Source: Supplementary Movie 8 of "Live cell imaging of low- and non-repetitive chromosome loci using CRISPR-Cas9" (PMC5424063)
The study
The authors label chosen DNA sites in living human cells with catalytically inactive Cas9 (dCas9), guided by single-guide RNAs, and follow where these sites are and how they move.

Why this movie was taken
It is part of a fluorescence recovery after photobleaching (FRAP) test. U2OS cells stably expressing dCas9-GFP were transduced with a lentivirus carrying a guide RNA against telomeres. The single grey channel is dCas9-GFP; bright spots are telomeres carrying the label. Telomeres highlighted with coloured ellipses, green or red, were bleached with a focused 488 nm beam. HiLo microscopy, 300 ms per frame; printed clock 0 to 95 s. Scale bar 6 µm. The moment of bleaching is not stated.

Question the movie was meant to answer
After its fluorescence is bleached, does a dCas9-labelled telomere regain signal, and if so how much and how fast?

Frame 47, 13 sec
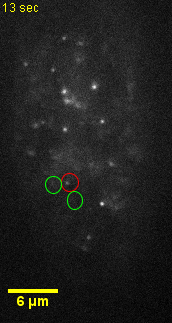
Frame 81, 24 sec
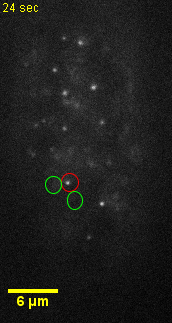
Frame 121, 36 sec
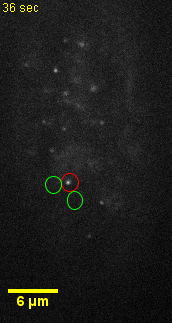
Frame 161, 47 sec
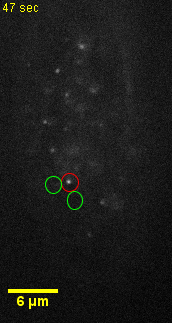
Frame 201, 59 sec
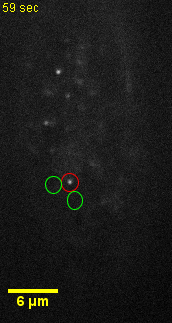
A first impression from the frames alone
The red-ringed 'recovery' coincides with left-side unbleached telomeres sharpening while central and right-hand ones fade. Seen: between about 16 and 51 s the upper-left telomere rises from faint to among the brightest, and two left mid-nuclear telomeres become distinct points. Several central and right-hand telomeres fade or blur over the same period. The red-ringed telomere brightens in the same window. Inference: the focal layer sweeps across the nucleus in a spatially ordered way, as a tilt would produce. This gives a geometric explanation for the apparent FRAP recovery that goes beyond random flicker. It also strengthens the negative result, because the left green-ringed site lies on the same flank and stays dark.

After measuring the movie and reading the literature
Bleached telomere's 'recovery' may be depth movement
In one movie published as partial recovery, the single returning telomere (1 of 3 bleached) stays flat for about 13 seconds and then brightens in bursts while 8 of 50 never-targeted telomeres also brighten and the telomeres draw together, so movement in depth is a reasonable but unproven alternative to new dCas9 binding, and a simple left-side tilt does not fit.

The test that would decide this, depth information, does not exist for a single-plane movie, and the substitute I could run, predicting the red trace from unbleached telomeres, did no better than chance. What follows is a graded alternative for one cell, not a refutation.

The question is whether a bleached telomere regains label because new dCas9-GFP binds or because it moves into the imaged layer. Of three bleached telomeres one returns, the red-ringed one. The first reader saw left-side, never-bleached telomeres brighten with it and proposed a tilting focal layer.

The brightening is real but belongs to a minority: 8 of 50 unbleached tracks are brighter at 48-57 s than at 12-16 s, and 3 of 50 match the red one. There is a left excess, 6 of 14 against 2 of 36, whose strength depends on where the line is drawn (p 0.004 to 0.055). Eight of the 14 left telomeres fade, some about 1 µm from one that rises. Position on a plane explains only 8% of the change (p=0.15). So a simple tilt sweep is not supported. Nor is 'sharpening' a fair word: the red and upper-left spots brighten at constant width.

The red trace does not follow the published kinetics. The paper gives a lifetime near 3 s. Here no such recovery is detectable for 13 s, even after allowing for imaging bleaching (9.3±9.2 units); then the spot climbs, falls and climbs again, while the free pool shrinks. When it fades at the end it broadens, as defocus would make it. Meanwhile the tracked telomeres draw together, by about 6% and 9% along the two axes by 71 s (13 spots). Movie 9 shows no such convergence, but lasts only 30 s.

Several measurements cut the other way. Most unbleached telomeres dim. The red rise begins before convergence is clear. Fast fluctuations are not convincingly shared, and the fall after 24 s, which I first took as common, is no larger in other spots than ordinary decay. Constant width fits binding as well as movement within the layer.

I put depth movement at about one half and genuine, irregular exchange at about 0.3. The dark green sites show bleaching without return, but do not strengthen either case: an unbleached neighbour of the left one fades too.

The paper reports the red recovery; I did not find the lag, reversal or unbleached risers in its text, Fig. 5 or supplement. Focus change as a FRAP hazard is familiar. The paper's 30-cell mean curve and its stable-binding majority are untouched by this one movie.

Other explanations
R1 Genuine dCas9 exchange (authors' reading): about 0.3. For: only one of three bleached spots returns; constant width; red rises more than 47 of 50 unbleached tracks. Against: 13 s lag, reversal, shrinking free pool. Slower or irregular exchange than tau 3.3 s is not excluded.
R2 Left-to-right planar tilt sweep (first reader): about 0.1. For: left excess of risers. Against: plane in x,y explains 8% of log change (p=0.15) and 12% of best-signal time (p=0.053), and rank correlation of change with x is 0.05; neighbours move oppositely; convergence in both axes. A changing or curved tilt is not excluded.
R3 Second or partly bleached neighbour inside the ring entering focus: a variant of the best explanation; the pre-bleach spot has a tail and a residue survives. Not excluded.
R4 Illumination shifting left: about 0.05. Left-up background 28.4 to 9.5, right-up 26.4 to 11.5, in parallel.
R5 Display scaling or duplicated frames: no duplicates, other spots fade smoothly; unlikely.

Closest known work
Nearest opened: PMC3415426 (focus passages), a FRAP model including acquisition bleaching; it attributes a deviation in the first 10 s to possible focus changes. Same caution; differs in using focal adhesions and not treating apparent recovery from axial motion.
PMC5424063 (source, opened): makes the recovery claim. Left as new: a pixel check of its one partial-recovery movie showing lag, reversal, unbleached risers and convergence.
PMC6225728 and PMC5863892 (opened by keyword only): dCas9 locus imaging, no FRAP or photobleach matches.
PMC12461648 (not opened, abstract): FRAP of moving 53BP1 foci. PMC10786458 (not opened, abstract): light-driven thermal chromatin displacement with unchanged nuclear area.
The source's ref. 28 (12 min recovery) was not found or opened. Focus drift as a FRAP hazard is established knowledge.

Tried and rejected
Tilt plane: not significant. Predicting red from 16 unbleached spots: no better than chance, and it also fails for unbleached riser x50,y150. Shared fall after index 82: first taken as support, then rejected because it matches ordinary decay. Width as focus test: uninformative during the rise. Normalising to unbleached decay: lifts untargeted risers too. Nuclear outline: too noisy to show whether the envelope contracts. Matching Fig. 5d by eye: undecided.

